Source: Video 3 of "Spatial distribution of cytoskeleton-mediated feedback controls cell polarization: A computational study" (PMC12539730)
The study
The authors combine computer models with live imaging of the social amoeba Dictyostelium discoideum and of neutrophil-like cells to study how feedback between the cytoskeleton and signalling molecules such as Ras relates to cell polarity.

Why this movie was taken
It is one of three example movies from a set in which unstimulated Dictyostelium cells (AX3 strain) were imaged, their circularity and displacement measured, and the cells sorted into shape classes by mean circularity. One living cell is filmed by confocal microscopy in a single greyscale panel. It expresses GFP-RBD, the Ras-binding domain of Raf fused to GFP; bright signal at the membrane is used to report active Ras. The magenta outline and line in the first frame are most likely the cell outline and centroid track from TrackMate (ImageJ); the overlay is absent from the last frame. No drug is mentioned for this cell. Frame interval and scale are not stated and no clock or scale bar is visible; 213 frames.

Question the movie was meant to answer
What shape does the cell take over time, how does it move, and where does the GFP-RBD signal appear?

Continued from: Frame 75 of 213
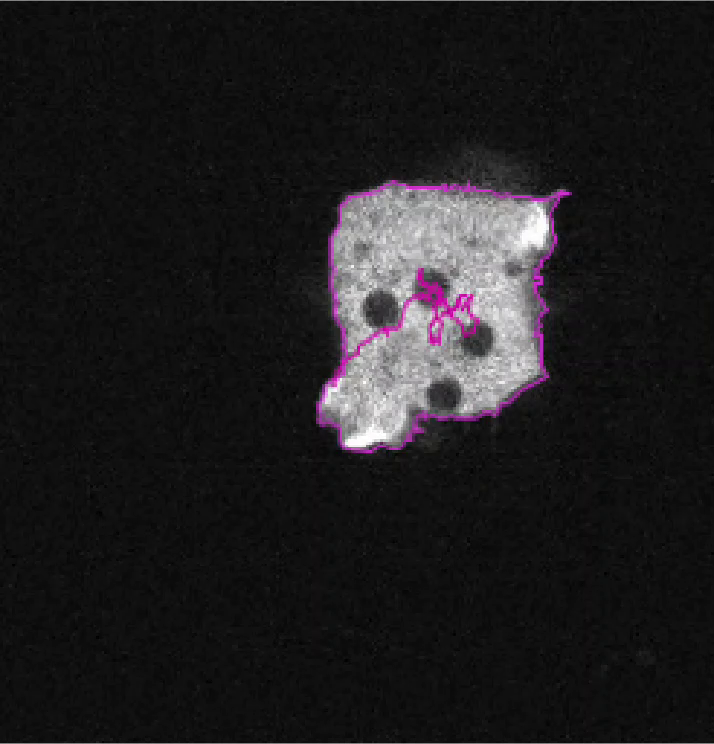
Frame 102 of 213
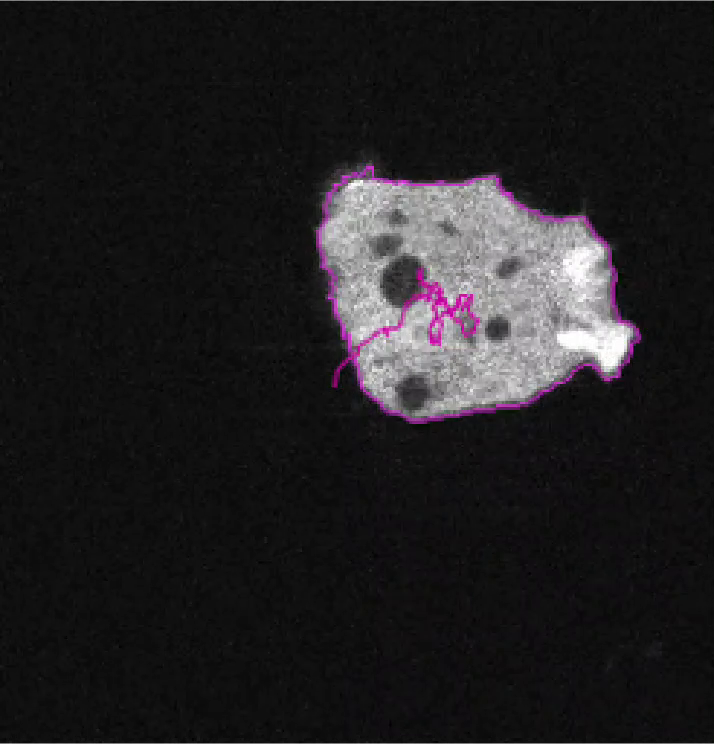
The amoeba builds a strong front at its lower lobe, loses it, and shifts its main Ras activity to the opposite flank. The lower lobe first splits in two, each branch carrying a GFP-RBD patch, and the larger branch grows into a long pseudopod. Other Ras sites then fire almost all around the cell, including the lower corner that had shrunk to a point. As that corner becomes the dominant patch, the pseudopod loses its signal, tapers and rounds off quickly, consistent with competition plus cortical contraction. The upper lobe and the near flank later dim and withdraw, leaving loose polarity toward the far flank, although one patch there is fading and moving inward.

Three consecutive moments of this collapse (frames 92-94) are the source of the displaced images at 6, 36 and 74. Seen in order, the unlabelled "tail" in those images is the collapsing pseudopod, not a stable rear.

A cleft between the two far-flank patches closes without a clear new vacuole, so uptake is unproven. A large irregular vacuole appears, swells, rounds and then shrinks away, consistent with contractile-vacuole filling and discharge, unless focus shifted.

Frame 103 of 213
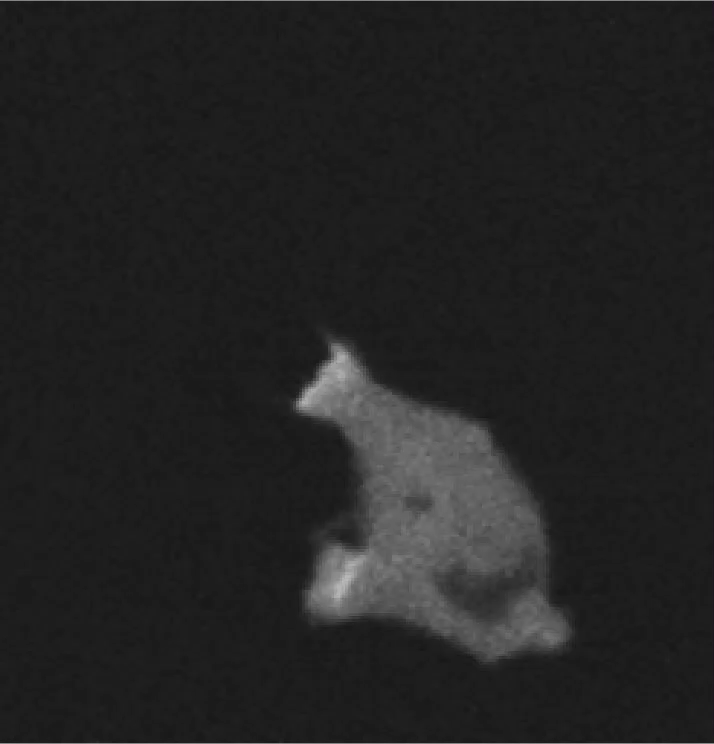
The amoeba shown now is elongated and three-lobed, with Ras-active sites at separated lobes and a long, smooth, unlabelled flank, probably contracted or quiescent cortex. This cannot be one step from the squat cell of the previous frame. The tracking overlay is gone, the contrast has changed, and the cell's centre lies well off the drawn track. The movie has probably cut to another sequence, perhaps of a different cell, so I read no handover from the far-flank patches, and the dimmer cytosol and signal are not evidence of lower Ras activity.

Here, GFP-RBD is enriched along the flared end of a narrow upper lobe, whose pointed corners carry a thin projection, probably a filopodium. A sharper streak crosses a lower lobe inside its edge, which could be a ruffle, a fold or the wall of a macropinocytic cup. A third lobe is only slightly enriched. Competing fronts thus appear here too. The large irregular dark region near that lobe excludes reporter and may be a filling contractile vacuole or an internalised compartment.

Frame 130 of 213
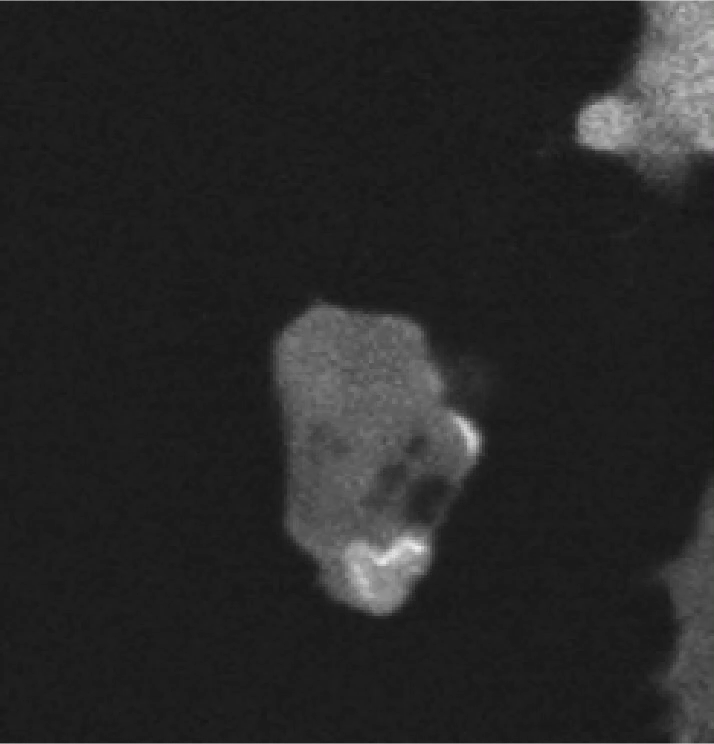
The amoeba gives up both of its paired lobes, passes through a lull in Ras activity, then rebuilds its front at the lower end. GFP-RBD first saturates the lower lobe's tip and rims the upper lobe, while the lower signal breaks into round interior spots; both then fade until almost no edge is labelled. New rims soon appear along the lower margin, around the adjoining corner and at the upper tip. Such a near-total lull and re-firing fits an excitable Ras network with a refractory phase. The lower band wins and a lobe pushes out there; the corner loses its signal and is withdrawn, leaving a separate flank arc. The upper end becomes blunt and quiet, so polarity is loose.

The band now zigzags inside the lobe, so it is probably a fold, ruffle or cup wall. The cleft between the paired lobes fills without an obvious new vacuole, arguing against uptake. The irregular dark region resolves into round vacuoles that later become angular, consistent with contractile-vacuole cycling.

This cell's continuous remodelling and the neighbours entering view, without contact, support a separate sequence.

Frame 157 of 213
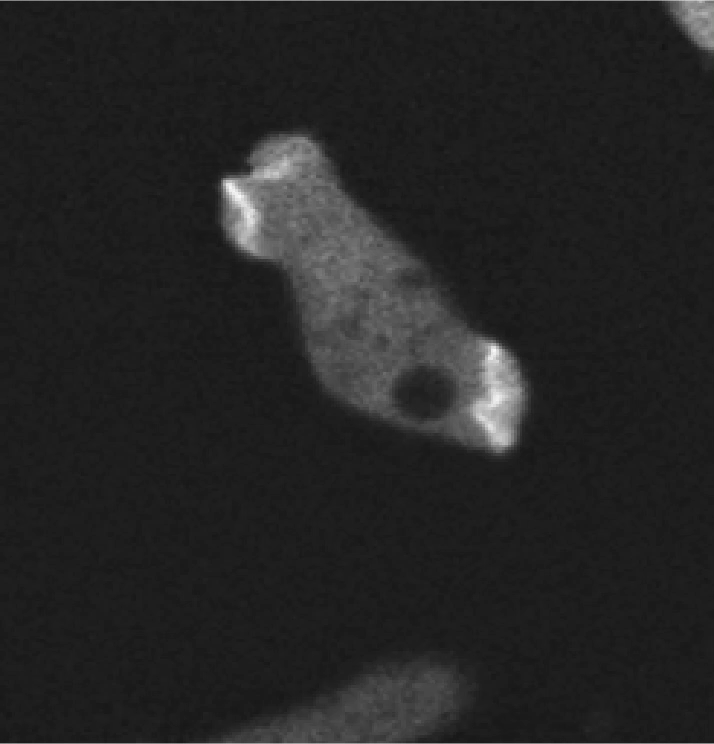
The amoeba drops its lower front and fires Ras at new corners in succession, ending stretched between two opposed fronts. The lower lobe's lead was brief: it goes quiet and is pulled in as GFP-RBD appears at both upper corners, then at the lower ones, making the cell four-cornered. Both upper fronts then lose their signal while a compact spot lingers at the lower left. Soon the upper left corner re-fires along with the lower right, and the unlabelled corners round off. Re-firing at the same corner after a pause fits an excitable Ras network with recovery, while cortical contraction probably draws in the losing sites.

Bands start at the edge and come to lie inside lobes that extend beyond them. This favours a ruffle, fold or cup wall. The lower left band closes into a small ring and then a compact spot, as a shrinking cup or basal patch might, but no fluid-filled vacuole follows. The cell seems to jump toward its upper end as the upper corners fire, but the neighbouring cells jump with it, so this is mostly a movement of the whole field and not locomotion.

One large vacuole rounds up, gives way to several small ones, and a large one reappears nearby, strengthening the contractile-vacuole interpretation, though focus could contribute.

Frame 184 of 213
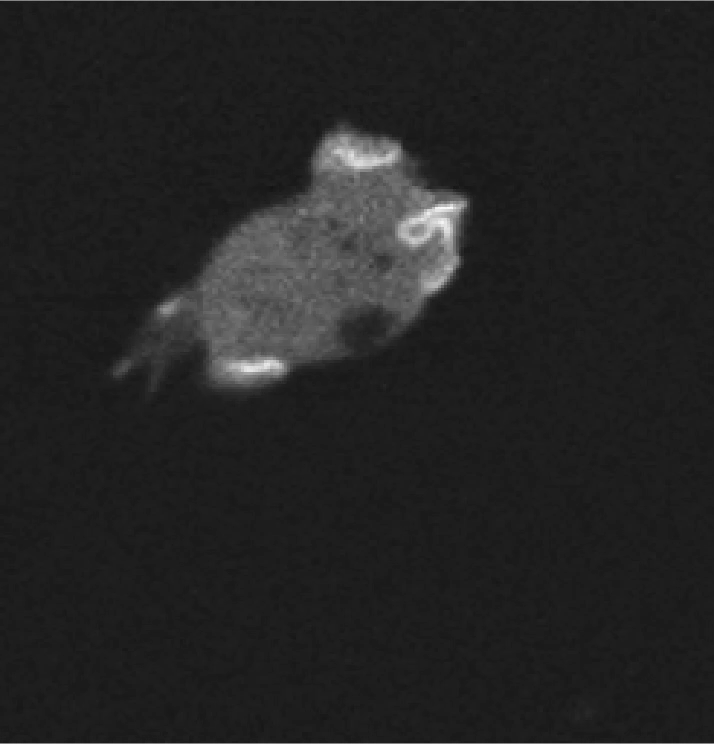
The amoeba turns its axis by collapsing both old fronts and firing Ras at new corners. The upper GFP-RBD bands shrink to compact spots and go dark while the lower right tip keeps a broad, blurred patch. Ras then fires strongly at the left corner, and the lower right front splits into two lobes around a notch before dimming to one interior spot. Thin rims appear along the upper margin while the left patch is still bright, another overlap consistent with competition. The left patch then draws in as two small rings, which shrink and vanish as that lobe collapses. Their centres stay brighter than cytosol, so they look more like contracting Ras domains on membrane than fluid-filled macropinosomes, though small cups cannot be excluded. Activity next concentrates at the upper right, and the unlabelled lower right lobe is pulled in, probably by myosin-driven contraction.

The cell ends compact, with Ras-active sites at the upper lobe, right corner and lower left margin. The left lobe has shrunk to thin, partly bright-tipped threads, supporting my reading of such extensions as withdrawal remnants or retraction fibres. At the right corner, active membrane curls into a loop around a dimmer interior, a possible macropinocytic cup or a fold; sealing is unseen.

The large vacuole disperses, returns, rounds up and shrinks, continuing the probable contractile-vacuole cycle.

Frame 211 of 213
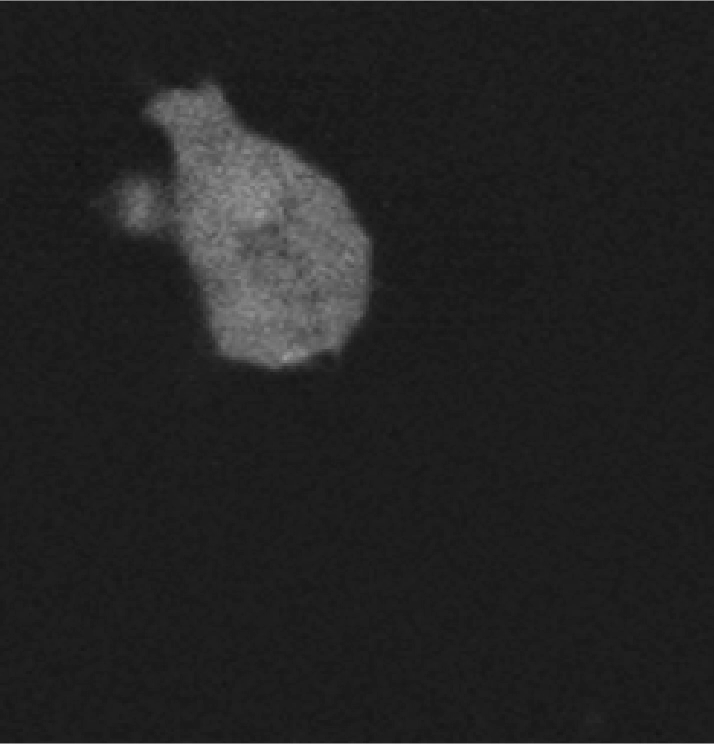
The amoeba shuts down all three Ras sites, passes through a near-total lull, builds one new front and then loses that too. The right corner goes dark first, then the upper and lower-left GFP-RBD patches turn diffuse and fade as the lower-left lobe is pulled in. Through the lull the cell contracts, losing about a third of its visible area and becoming smoothly rounded below, as expected when Ras-driven extension stops. Ras then fires on the shoulder beside the old upper lobe. It spreads through a broad, ruffled lobe that elongates, and the cell spreads again; signal then retreats to one tip and vanishes as the lobe narrows. Two lulls around one burst support excitability with recovery. Only a weak, brief signal at the lower-left corner accompanies this front, so its collapse suggests self-limitation as well as competition.

The cytosol does not brighten while the membrane empties. It rises by only about a tenth once the cell has contracted, and stays there while the new front is bright, so cell thickness explains it better than reporter release. The blurred body beside the flank is probably an out-of-focus protrusion.

The right-corner loop opens back into a plain rim without a traceable vacuole, arguing against a macropinocytic cup. Two round vacuoles vanish late, consistent with contractile-vacuole discharge or a focal shift.

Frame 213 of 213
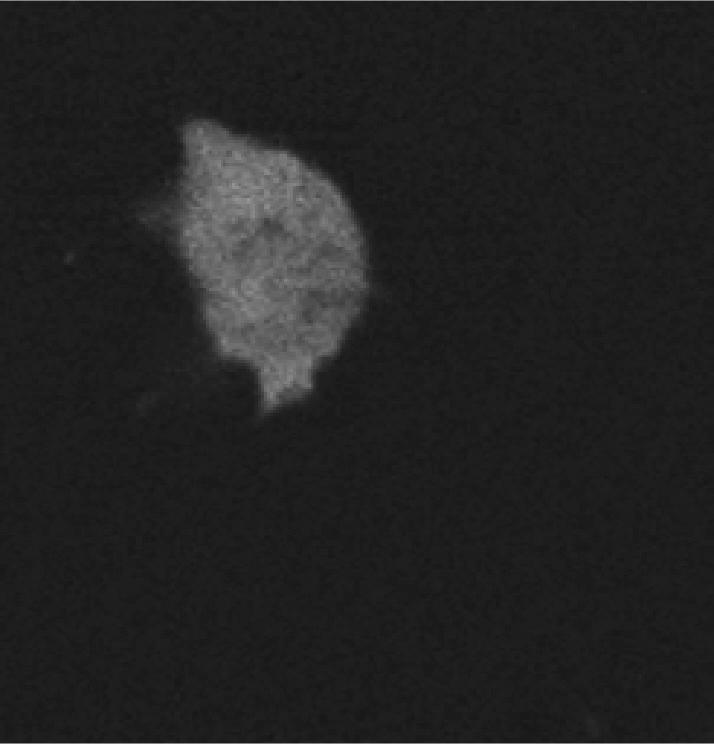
The amoeba is swapping ends again: it pulls in its collapsed upper front and pushes a new protrusion from the opposite margin. The upper lobe shortens and narrows from a two-cornered end to a single blunt point, probably through cortical contraction now that Ras is off there. A weak GFP-RBD spot was already on the lower margin in the last frame, so the lull I described was not quite complete. That spot brightens slightly as the membrane bulges, then a short, angular lobe projects with only diffuse, modest signal. Ras activity therefore precedes this extension, as an excitable Ras-actin network would predict, but it is far weaker than in earlier fronts. The corners suggest actin-driven growth more than a smooth pressure-driven bleb, though actin is unlabelled.

The blurred body beside the flank fades to a wisp, consistent with withdrawal of an out-of-focus protrusion. The movie ends with polarity still unsettled, and with reshaping rather than sustained travel.

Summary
In other work on Dictyostelium, Ras switches on in self-organising membrane patches (PMC6432713) that promote actin assembly and receive feedback from it, while myosin II contracts quieter cortex. Here, with no added stimulus mentioned, GFP-RBD patches repeatedly lit, spread, split and faded at several edges, and lobes usually grew there and withdrew after signal loss. The first amoeba began multipolar (frame 1), passed through an edge lull (19–21) and re-fired (by 23), spread with an almost continuous Ras-active cortex (between 23 and 35), contracted to a triangle with a bright tip (60), then moved its dominant front between corners and flanks (60–102). At frame 103 the movie cuts to another sequence, probably of another cell. That amoeba also swapped ends, through lulls (116–118, 191–194), and finished with a weakly labelled new protrusion (213). Frames 6, 36 and 74 are displaced duplicates of 92, 93 and 94, and without them the first sequence is continuous. Frame interval is unknown, so rates cannot be given.

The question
Largely answered, without absolute units. The amoeba takes no stable shape: it is irregular and multipolar (1, 23), compact or triangular (60), elongated and three-lobed (103), and smoother with one small protrusion (213). Its measured outline circularity averages about 0.53 in both sequences, against roughly 0.4 for cells in the paper's polarized and intermediate movies measured the same way, though image scales differ. In the first sequence its centre moves less than half a cell length early (1–28), then wanders with no further net gain (to 102); net travel is a quarter of the path, against one half to two thirds in those other movies. In the second sequence it appears to drift about one cell length (103–213), but part of that is a movement of the whole field shared with its neighbours (134–138), leaving about two thirds. GFP-RBD appears at lobe tips, along margins and in patches inside the edge (1, 23, 60), but the edge can be nearly unlabelled (19–21, 193, 213). Speed and the authors' class limits cannot be read without time and scale.

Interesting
First, strong Ras activity does not always mean extension: a lower tip retracted while still bright (60–64), whereas the final lobe grew with weak signal (211–213). Contraction or adhesion may override local actin assembly. Moderately confident; image Ras, F-actin and myosin II together, and inhibit myosin.

Second, near-total lulls precede re-firing (116–118, 191–194), and one front collapsed without a strong rival (200–211). This could mean an excitable network with recovery and self-limitation, as well as competition. Moderately confident, though one focal plane may miss patches; use volumetric imaging and optogenetic Ras pulses at varied delays.

Third, patches often move inside the edge and become compact (14–23, 35–48), and some interior bodies last more than 20 frames before fading (1–23), so they are not nuclei. They are probably Ras domains on the substrate-facing membrane, which in other work depend on the NF1 loss of axenic strains (PMC5154761); some may be macropinocytic cups. One patch gave way to bright rims around a dark lumen (44–47), the best candidate for a macropinosome, while later rings and loops left no fluid-filled vacuole (177–179, 184–185). Low confidence in uptake because sealing was never seen; use TIRF, fluid-phase dextran and NF1-restored cells. A contractile-vacuole marker would separate ingested medium from the vacuole cycling suspected here.

